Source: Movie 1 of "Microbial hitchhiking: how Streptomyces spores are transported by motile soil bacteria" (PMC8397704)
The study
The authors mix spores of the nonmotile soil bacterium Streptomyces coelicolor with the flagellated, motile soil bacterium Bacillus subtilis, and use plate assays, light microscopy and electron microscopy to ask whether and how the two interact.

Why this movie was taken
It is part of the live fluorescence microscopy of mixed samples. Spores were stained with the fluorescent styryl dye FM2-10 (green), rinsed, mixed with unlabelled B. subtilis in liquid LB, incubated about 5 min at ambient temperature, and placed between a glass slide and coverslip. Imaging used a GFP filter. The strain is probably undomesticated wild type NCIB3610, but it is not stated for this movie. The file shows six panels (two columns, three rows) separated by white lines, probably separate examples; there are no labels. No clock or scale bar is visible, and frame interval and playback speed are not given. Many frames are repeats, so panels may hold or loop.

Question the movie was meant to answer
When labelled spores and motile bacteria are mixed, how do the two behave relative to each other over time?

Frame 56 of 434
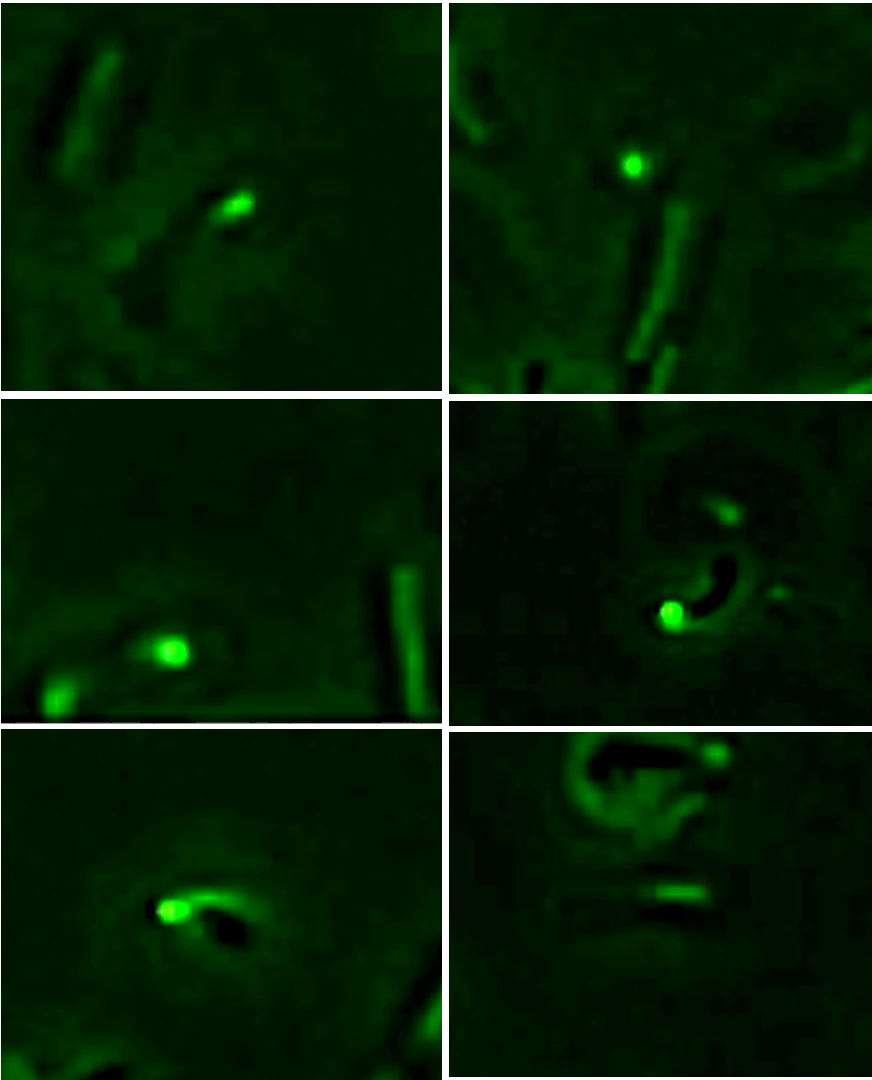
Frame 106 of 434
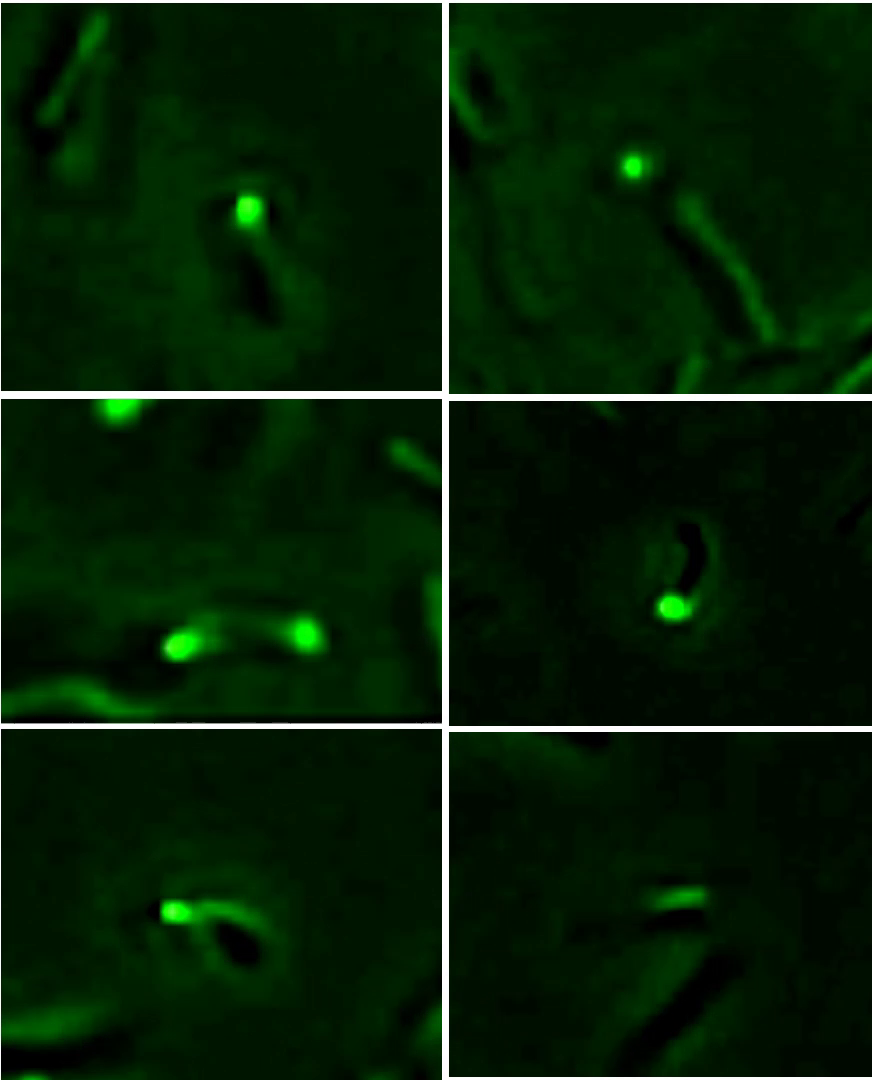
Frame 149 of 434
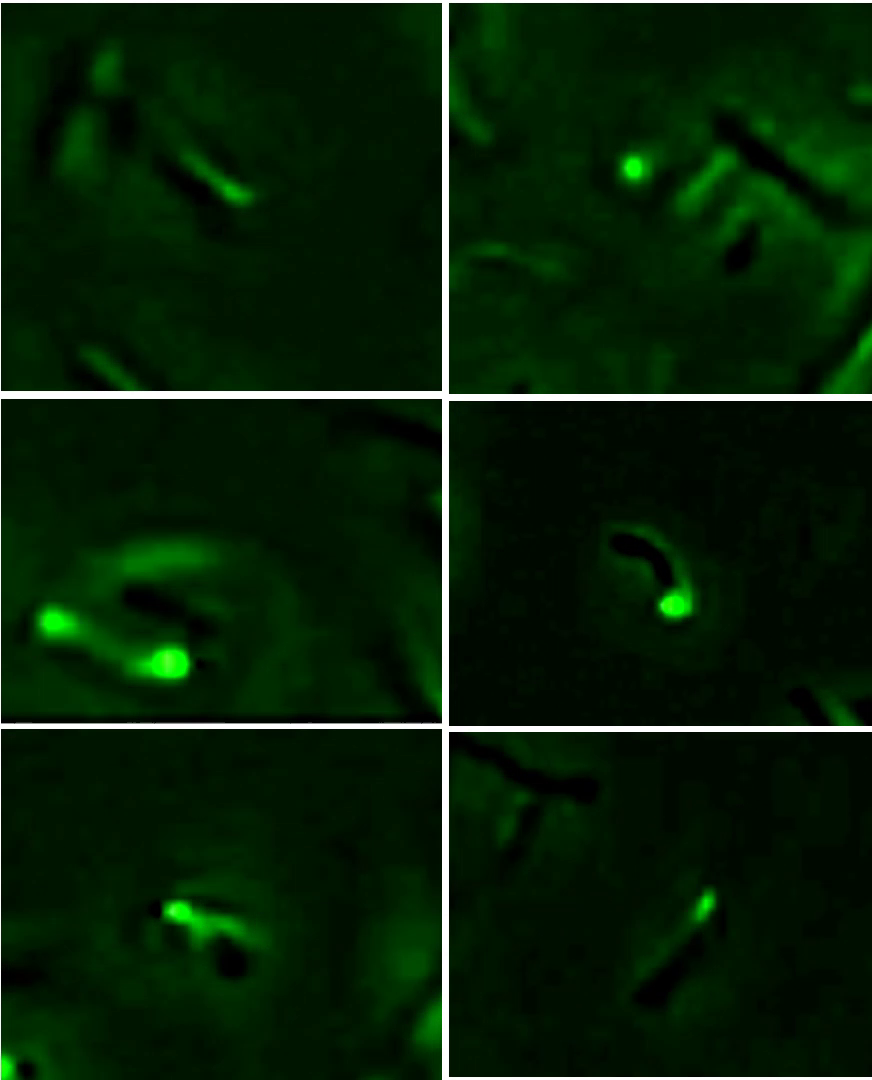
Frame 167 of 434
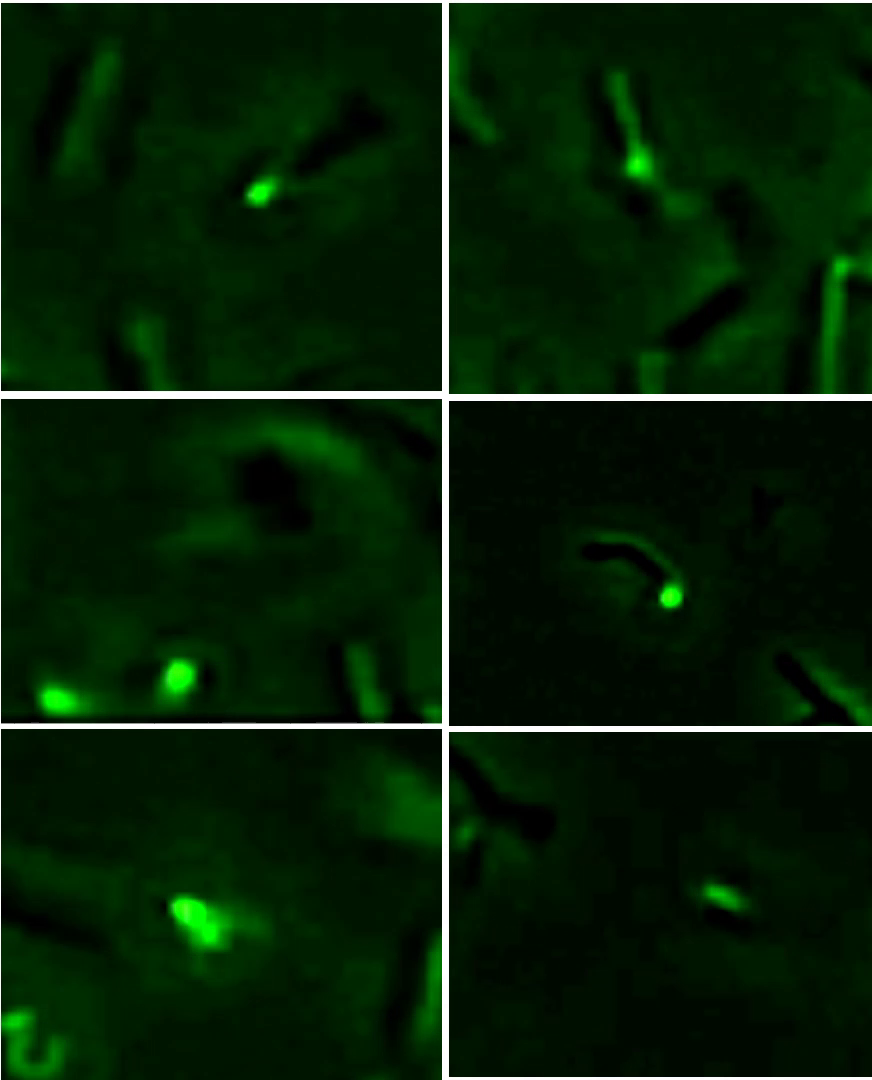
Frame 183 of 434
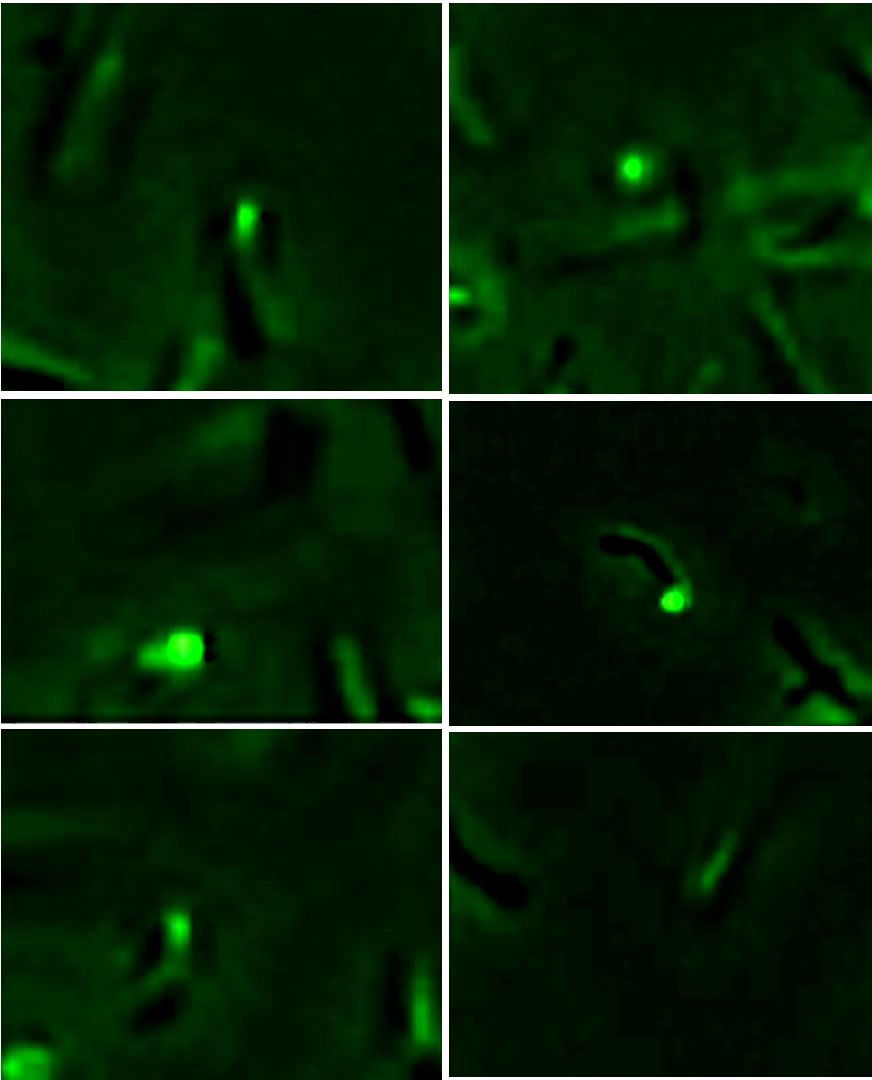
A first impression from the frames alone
The curve of each pivoting rod keeps its handedness, even when the middle-right rod reverses. Seen: the body bridging the middle-left pair appears to bow toward the side it is turning to (frames 38, 99-112, 149, 228-236). The middle-right rod appears to bow toward its clockwise flank while turning counterclockwise (137-167) and later clockwise (211-372). Inference: if drag or thrust bent the middle-right rod, the bow should flip on reversal. A built-in curve, or a kinked two-cell chain, fits better. A fixed curve could bias the turning direction or make the spore-bearing end press on the glass. The middle-left rod never reverses, so lateral flagella pushing its mid-body ahead of two dragged ends remains possible there.

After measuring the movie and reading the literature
A bent bacterium keeps its bend while pivoting
In one bent Bacillus cell (or cell pair) attached near a Streptomyces spore, the bend stayed on the same side in all 42 images that could be traced while it swung back and forth, but a second spore-bearing pair in the movie did not keep a constant bow.

Two things limit this finding. It holds for one of the two objects claimed, and the decisive controls (motors stopped, unladen rods, a septum label) do not exist in the files.

A rod held at one end may look bent because drag bends it, in which case the bend should flip when rotation reverses, or because it is built that way, in which case it should stay. After removing held and looped frames, the middle-right panel has 43 originals, of which 42 could be traced. The rod bends to the same side in 42/42, by 48 +/- 7 degrees. It swings counterclockwise by about 100 degrees, returns, and reverses again, without a full turn. Mean bend is 49 degrees in either direction and 47 when nearly still. In the parent recording, every frame that could be traced bends the same way (32/32 at the loosest threshold), including three of seven earlier images; the other four could not be read. The size of the bend is not constant: it ranges from 32 to 64 degrees, is lower early on and falls with apparent length, so tilt or tracing adds scatter.

The bend lies near mid-length. A two-arm kink fits better in 30 of 42 frames and a smooth curve in 12. Fig. 3A seems to show this rod as two arms. A kinked sister pair is therefore likeliest, but a single curved cell is not excluded. Most neighbouring rods are nearly straight: median 10 degrees, 3% above 40.

The middle-left pair does not keep a constant bow. It bows to the leading side in frames 37, 98, 106, 149, 167, 228 and 235, is near straight in 46, 132, 141, 158, 210 and 219, and curves the other way in frames 1 and 10. Focus changes and a neighbouring rod prevent a firm reading.

The mechanism is probably ordinary: flagellar torque is too small to bend a walled rod by tens of degrees (inference; stiffness of E. coli has been measured, PMC3879274). That the bend biases turning or presses the spore on glass is untested; this rod turns both ways with the same bend.

The paper reports rotation around stationary spores and pictures the bent cell without discussing its shape. Supplementary Movie 2 is the same recording, so there is no replicate. The supplementary document could not be read. What is new is one traced example, of low interest.

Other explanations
1) Drag or thrust bends the middle-right rod: about 0.04. Predicts a flip or weakening on reversal; not seen. Small bending of a few degrees is below the 7 deg scatter and not excluded. 2) Smooth intrinsic curvature of a single cell: about 0.28. Also built in; 12/42 frames favour it. 3) Apparent bend from tilt: about 0.03 for the whole bend; part of the scatter probably is tilt. 4) Body stuck to glass in a bent state: about 0.05; unlikely as the rod sweeps more than 100 deg. 5) Middle-left pair: lateral flagella pushing the mid-body, a rolling bent body, or focus and fringe effects. Not separable; roll or focus favoured (about 0.7) because the projected bow disappears and seems to reverse.

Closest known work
Nearest opened: PMC3879274, flow-bent filamentous E. coli; non-growing cells recover elastically and growing cells keep part of a deformation. Same principle: a stiff rod can hold a set curve. Differs: species, filament length, external flow, no tether, no reversal. Left as new: only one traced example of a spore-held Bacillus rod whose bend does not flip on reversal. PMC8397704 (source, opened): same cell and pivoting, shape not analysed. PMC9326267 (opened): separates intrinsic from force-induced curvature in cyanobacterial filaments and cites about 3 MPa for B. subtilis; differs in organism and scale. PMC4438609 (listing only, a check, not opened): circular swimming near surfaces, not cell bend.

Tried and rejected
Bend dependence on rotation direction: none detected. Matching the other panels to Supplementary Movie 2 was not followed up by eye. Census of neighbouring rods: first attempt found no objects; redone at finer scale, 132 rods pooled from six time points (cells repeat), median absolute bend 10 deg, 3% above 40 deg, so the method returns straight rods and this rod is unusually bent. Strict thresholds on the parent recording traced few frames (3 and 14 of 50). Automatic bow values for middle-left frames 201 and 235 rejected as mis-picks; 201 remained contaminated by a neighbour's fringe after repicking. Speed and drag not computed: no clock or scale. An earlier statement of about 10 pre-panel originals is corrected to 7.

